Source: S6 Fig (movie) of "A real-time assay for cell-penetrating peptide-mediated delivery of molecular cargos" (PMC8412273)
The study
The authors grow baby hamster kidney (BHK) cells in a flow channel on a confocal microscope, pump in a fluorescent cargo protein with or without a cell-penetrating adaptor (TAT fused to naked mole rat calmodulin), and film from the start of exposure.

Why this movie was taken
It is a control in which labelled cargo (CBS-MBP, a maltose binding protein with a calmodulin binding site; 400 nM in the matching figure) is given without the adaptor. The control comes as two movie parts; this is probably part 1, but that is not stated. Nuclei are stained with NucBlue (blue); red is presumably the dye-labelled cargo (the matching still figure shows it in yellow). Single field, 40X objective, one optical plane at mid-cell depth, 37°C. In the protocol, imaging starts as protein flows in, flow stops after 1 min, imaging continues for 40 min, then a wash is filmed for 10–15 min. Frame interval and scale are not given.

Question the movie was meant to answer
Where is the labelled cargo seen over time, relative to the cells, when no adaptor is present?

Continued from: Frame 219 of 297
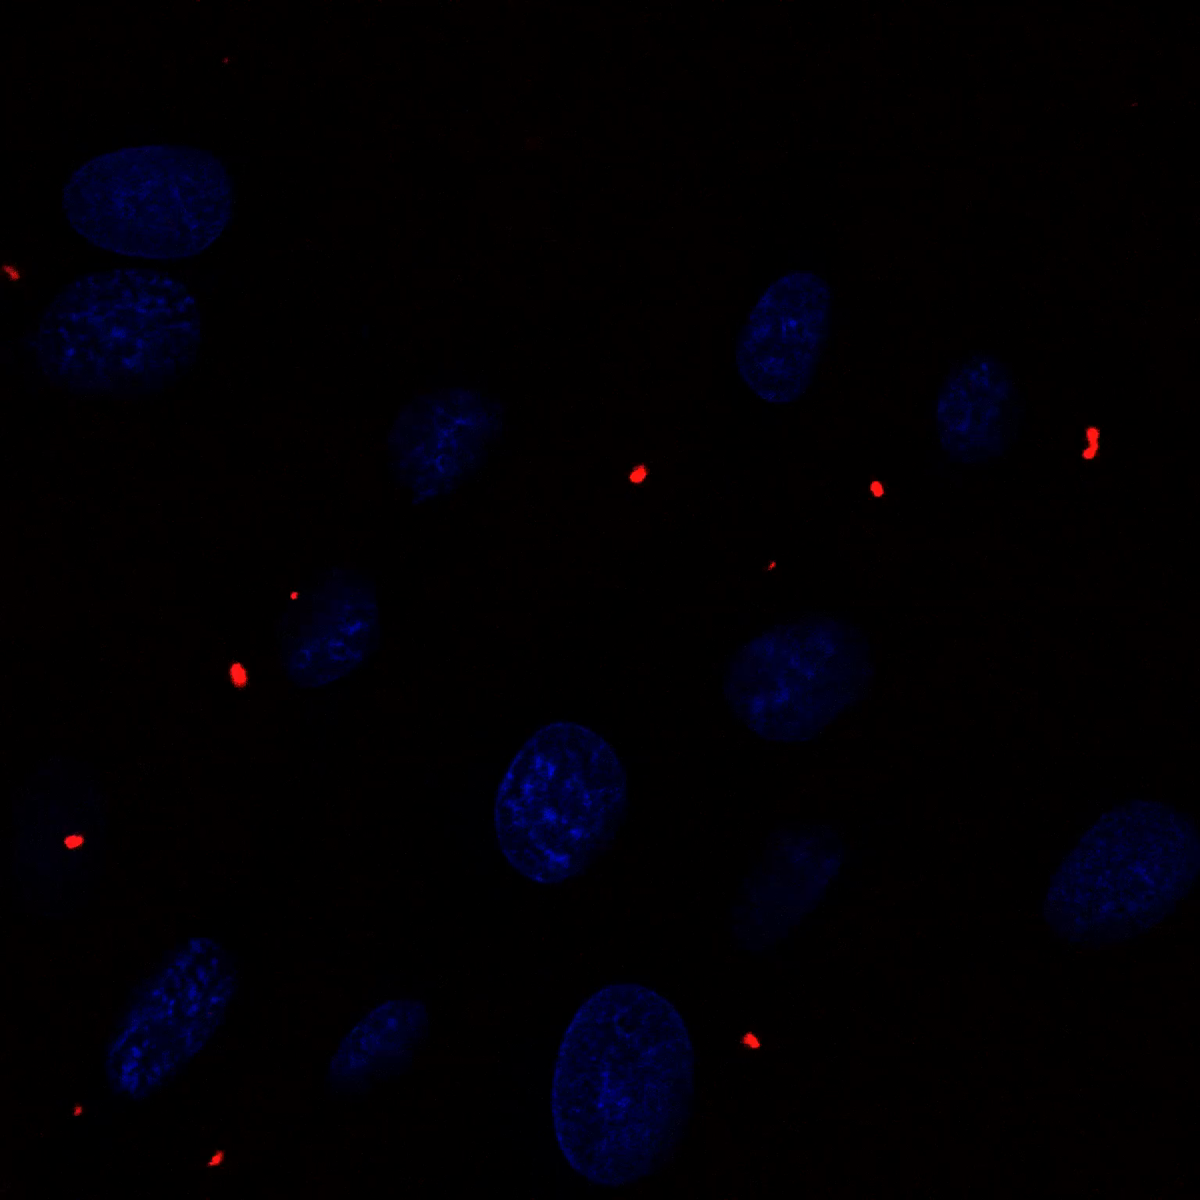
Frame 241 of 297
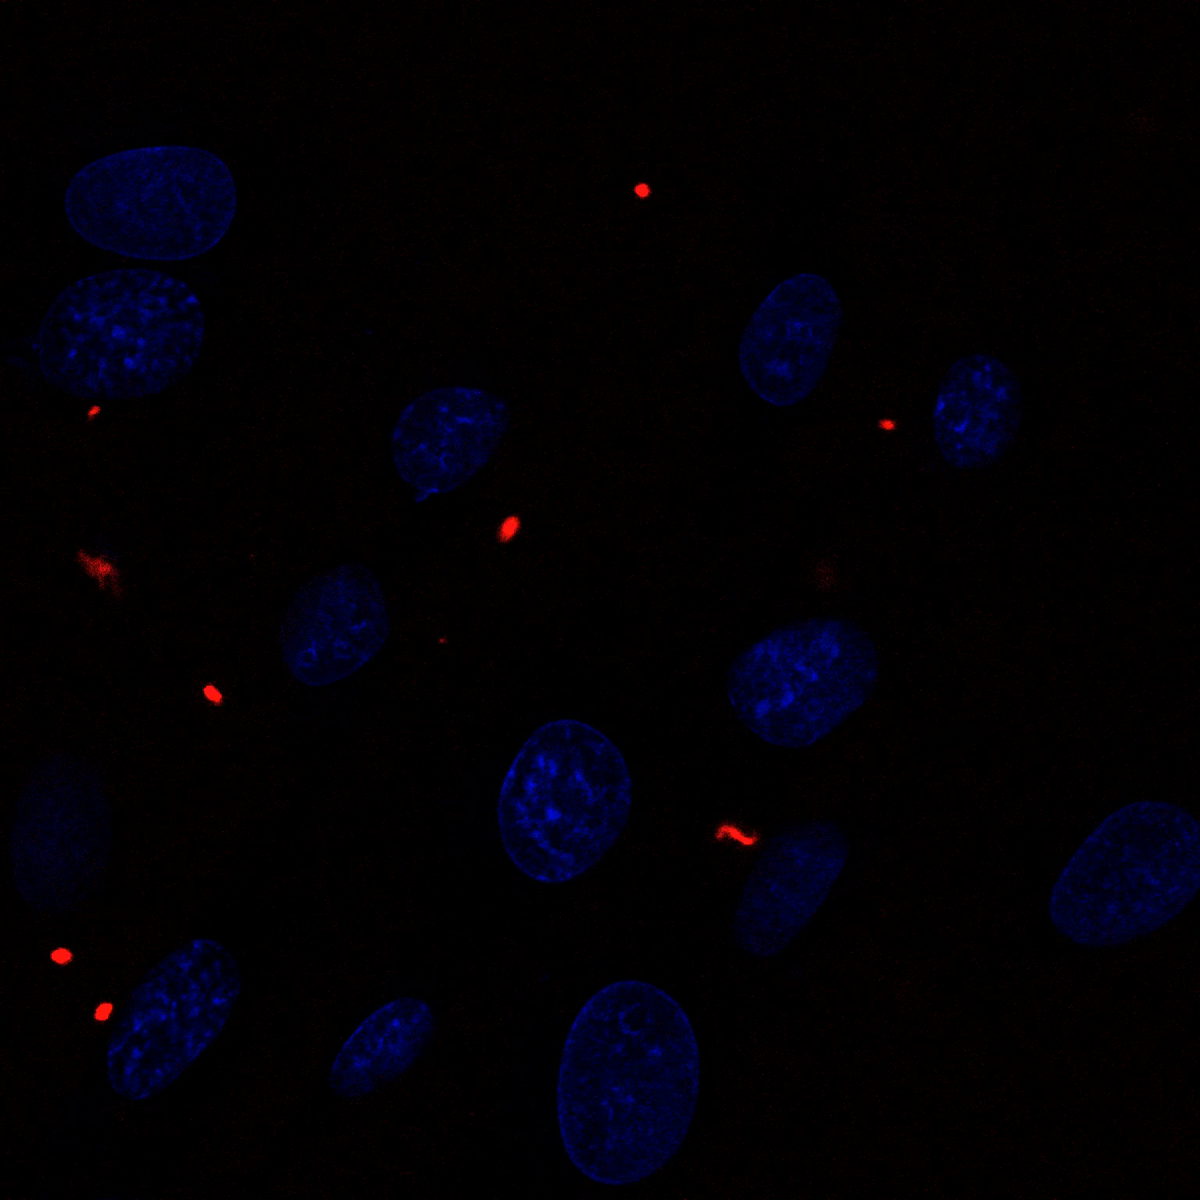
The BHK cells still do not hold on to CBS-MBP, and one clump now repeats the argument against nuclear entry. It approaches the dim nucleus left of centre, lingers along its border, then lies within its outline from about frame 233 to 238 before leaving. The nucleus stays intact, and a particle this large could not fit through nuclear pores, so the clump probably passed above or below the nucleus.

The clump over the far-left nucleus also leaves, so it was not captured there. Two others converge beside the lower-left nucleus, nearly meet, then separate; one now borders the nucleus, but cell contact is unproven. A large, ragged aggregate drifts in from beyond the left side, moving most of a nuclear length, so it arrives unattached. A kinked, threadlike aggregate appears beside the slender nucleus. A faint patch above the nucleus right of centre has barely moved over the last few frames: it may be a defocused aggregate or surface-bound cargo, and needs to persist.

Most nuclei regain brightness and sharp outlines, confirming the focal shift. The cell bodies stay dark in the dissolved cargo, at about a quarter of its level, so they still exclude it.

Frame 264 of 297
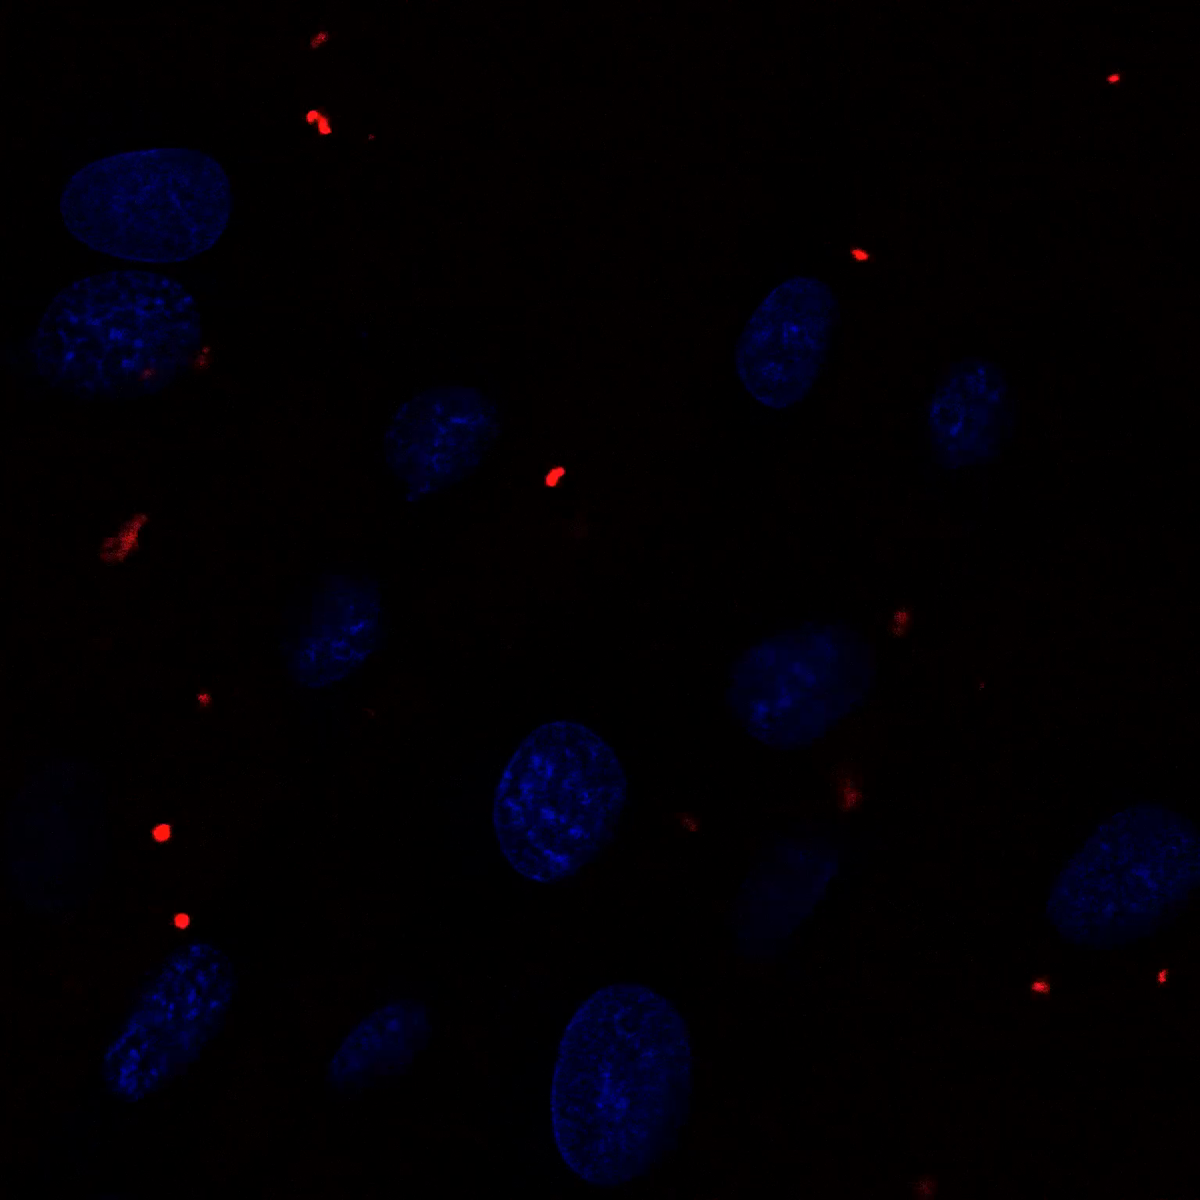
The BHK cells still do not visibly take up or firmly bind CBS-MBP. The faint patch above the nucleus right of centre sharpens into a clump, shifts and then disappears, so it was probably a defocused aggregate and not surface-bound cargo. A clump again overlies the dim nucleus left of centre from about frame 242 to 245 and is gone at once, as a particle passing above the cell would be. The clump bordering the lower-left nucleus creeps about two-thirds of a nuclear length along its edge and then beyond it, which rules out fixed attachment but not loose contact with the cell. The threadlike aggregate swings and bends beside the slender nucleus, then loses its sharp outline, as a flexible particle leaving the plane would.

The large, ragged aggregate at the left is the best remaining candidate for a tether: it turns to an opposite slant with little net movement. Its size alone could slow its diffusion.

At the end, faint spots overlie and border the second upper-left nucleus while several nuclei soften or fade. Aggregates above or below the nucleus, seen during a focal shift, explain this better than nuclear entry. The cells remain dark gaps in the dissolved cargo, so they still exclude it.

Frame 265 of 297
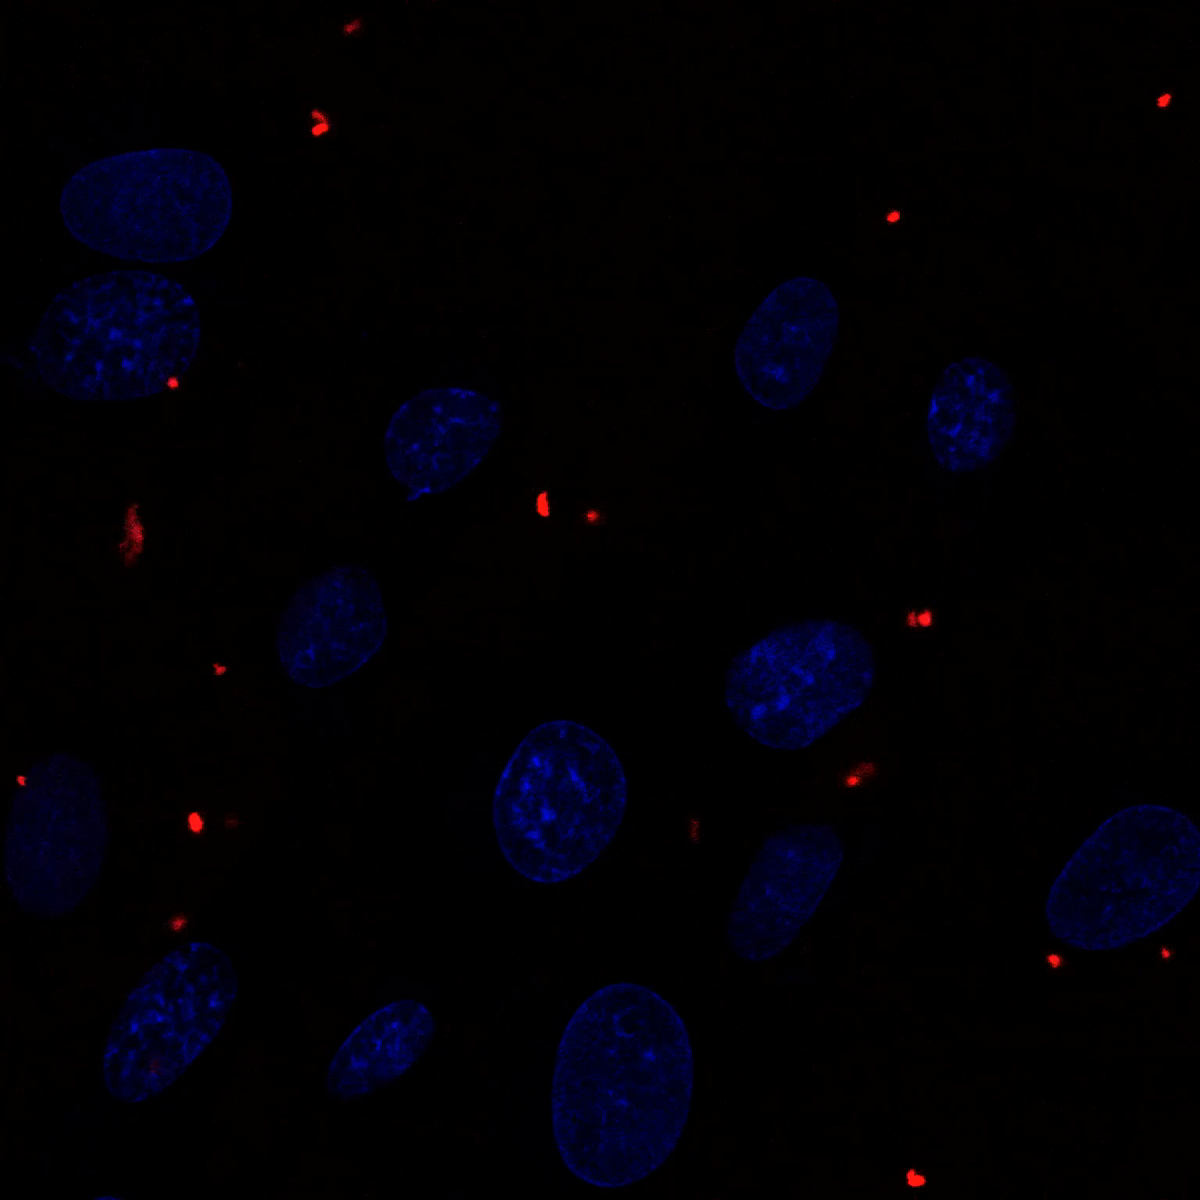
The BHK cells still show no clear uptake of CBS-MBP, and in this single step most cargo clumps move independently of the cells. Many shift in roughly the same direction, toward the upper right, while the nuclei stay put, but the bright clump near the centre goes the opposite way. Weak fluid drift plus Brownian motion would do this; anchored or endocytosed cargo should move with its cell. The ragged aggregate at the left swings nearly upright with little net travel, so a tether remains possible.

The nuclei regain sharp rims and the pointed protrusion, and the far-left nucleus reappears, confirming the focal shift. A sharp clump now sits just inside the lower-right edge of the second upper-left nucleus, in focus together with it. That weakens my claim that cargo there was well above or below, though it could lie against the cell where the nucleus curves away. It must persist to suggest binding or uptake. A faint speck in the lower-left nucleus's outline does not show nuclear entry.

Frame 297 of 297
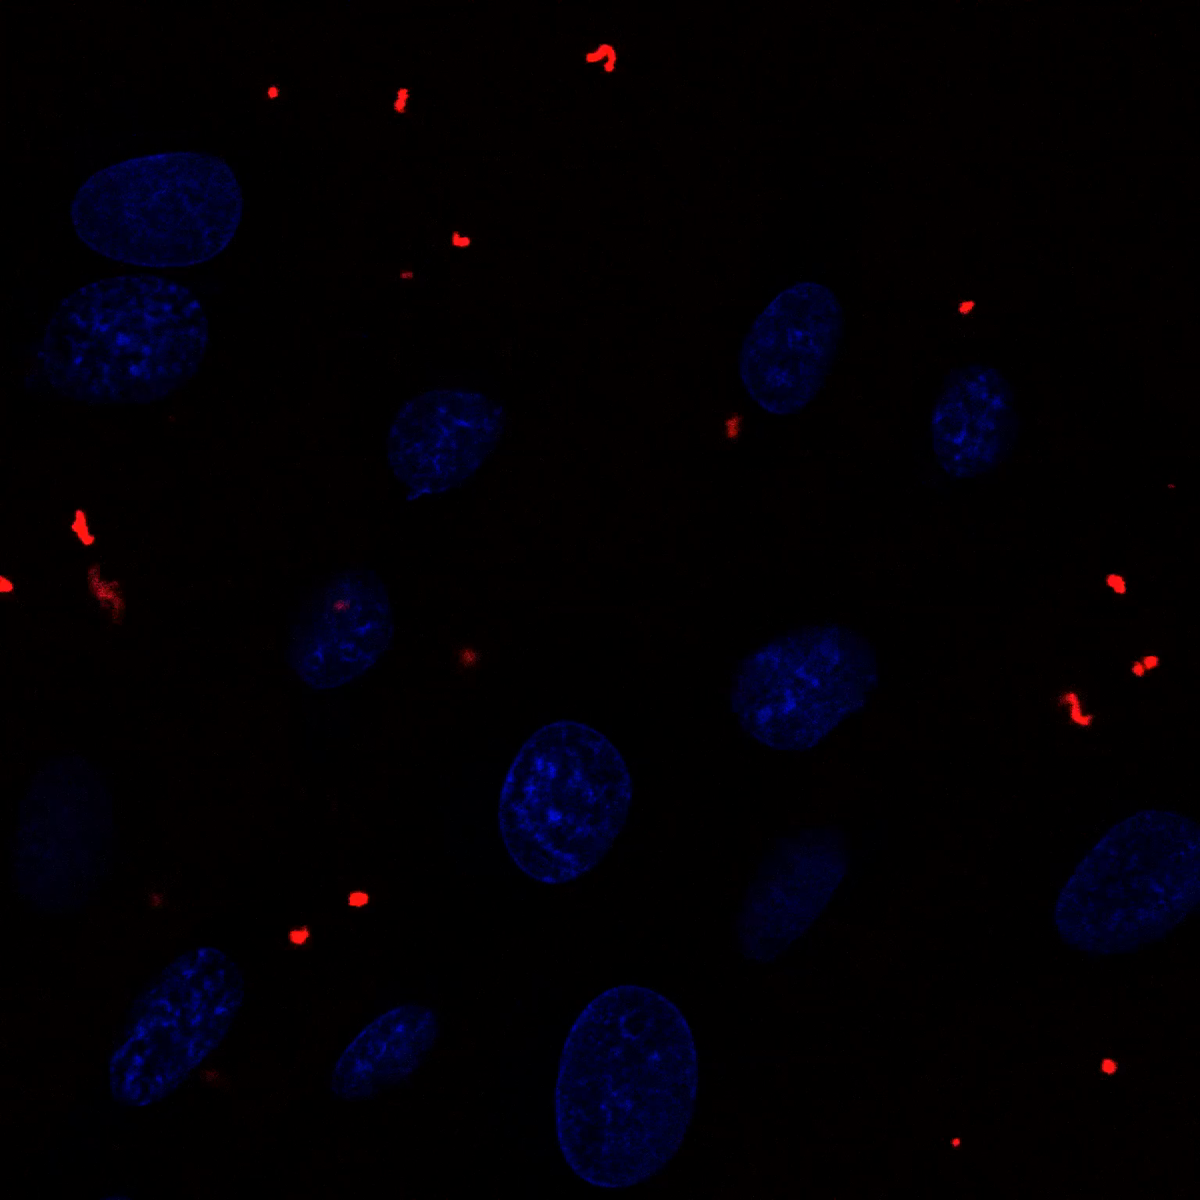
The BHK cells end this movie without visibly accumulating CBS-MBP. The clump at the edge of the second upper-left nucleus does not persist: cargo soon lies just beyond that border, and the site is empty once clumps have probably moved into the neighbouring space. This argues against binding or uptake there. The speck in the lower-left nucleus's outline is also gone, although that nucleus remains in focus.

The ragged aggregate at the left swings through several orientations and shifts about half a nuclear length, far more than the slight common shift of the nuclei, so a short tether now looks unlikely. A brighter clump arrives and turns beside it, but they do not clearly join. The bending thread moves away from the slender nucleus, as a flexible aggregate in medium could.

Faint cargo flickers at the dim nucleus left of centre over the last frames and now lies within its outline, too late to test for persistence. Nuclei stay intact. About twenty clumps are now in the plane, yet fewer than a tenth of those seen lately fall within the darkest cell bodies, which cover about a quarter of the field. Dissolved cargo also stays outside, at about four times its level over thick cytoplasm. Without adaptor, the cells exclude both forms as far as this movie can detect; slow uptake below detection remains unresolved.

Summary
BHK cells should keep out a folded protein such as CBS-MBP because it cannot diffuse through the plasma membrane. Without the TAT-calmodulin adaptor, only slow endocytosis or membrane damage would be expected to let it in. Times are frame numbers because the interval is unknown.

In frames 1–5 no cargo is detectable. A faint diffuse signal rises in the medium from about frame 7, levels off by about frames 22–28 and stays nearly constant to frame 297. From about frame 14 the cells appear in it as dark, often spindle-shaped gaps around the nuclei. Thick cytoplasm holds only a fifth to a quarter of the medium's signal and does not fill in. Fleeting specks start at frame 12. From about frame 77 larger clumps, presumably aggregated cargo, enter the plane, rising from about five at frame 105 to about twenty at the end. They tumble, wander with a weak, intermittent drift and pass nuclei. No nucleus or surrounding cytoplasm clearly gains signal. The cells appear to stay in interphase, with no visible division, chromatin condensation or nuclear fragmentation. Brief dimming of many nuclei fits focal shifts. Several nuclei move up to about half a nuclear length while the large lower one stays put, suggesting slow cell or nuclear movement.

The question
Without the adaptor, the labelled cargo stays outside the cells as far as this movie can detect. Dissolved cargo fills the medium and outlines the cell bodies, with a contrast that hardly changes between frames 31 and 297. Clumps also avoid the cells: from frame 60, only 6–10% lie over the darkest cell bodies, which cover about a quarter of the field. Clumps that overlie nuclei, such as those near frames 144, 184, 218 and 237, later leave, and the site at the second upper-left nucleus, occupied in frame 265, is soon empty. In the matching movie with adaptor, by contrast, signal around most nuclei exceeds that in the medium and keeps climbing, with bright threads and spots on the cells. The result agrees with other work in which an MBP cargo alone showed little tendency to enter BHK cells [PMC9720253]. Limits remain: the dissolved signal is very faint, the residual signal over cells is probably blur from medium above and below but could hide a little uptake, and one faint spot over the dim nucleus left of centre appears too late to judge.

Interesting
First, clumps become more numerous while their typical size hardly changes, and threadlike forms appear late (compare frames 159, 241 and 297). Cargo may be aggregating in the channel, or existing aggregates may be settling; the labelled identity is also presumed. I am confident in the change, not its cause. Filming cargo in a cell-free channel, with light scattering and unlabelled or free-dye controls, would separate these.

Second, one nucleus left of centre keeps a pointed protrusion whenever it is well focused, from frame 1 to 297. This could be a stable nuclear bleb or an attached micronucleus. I am fairly sure it persists, but unsure what it is. Z-stacks with lamin staining and a DNA damage marker would test it.

Third, nuclei differ in size and chromatin texture: some large ones are finely textured, while others carry coarse foci. Cell-cycle stage, ploidy or cell flattening could explain this, with low confidence because one optical plane misleads. Three-dimensional DNA measurement with EdU labelling and heterochromatin staining would help.

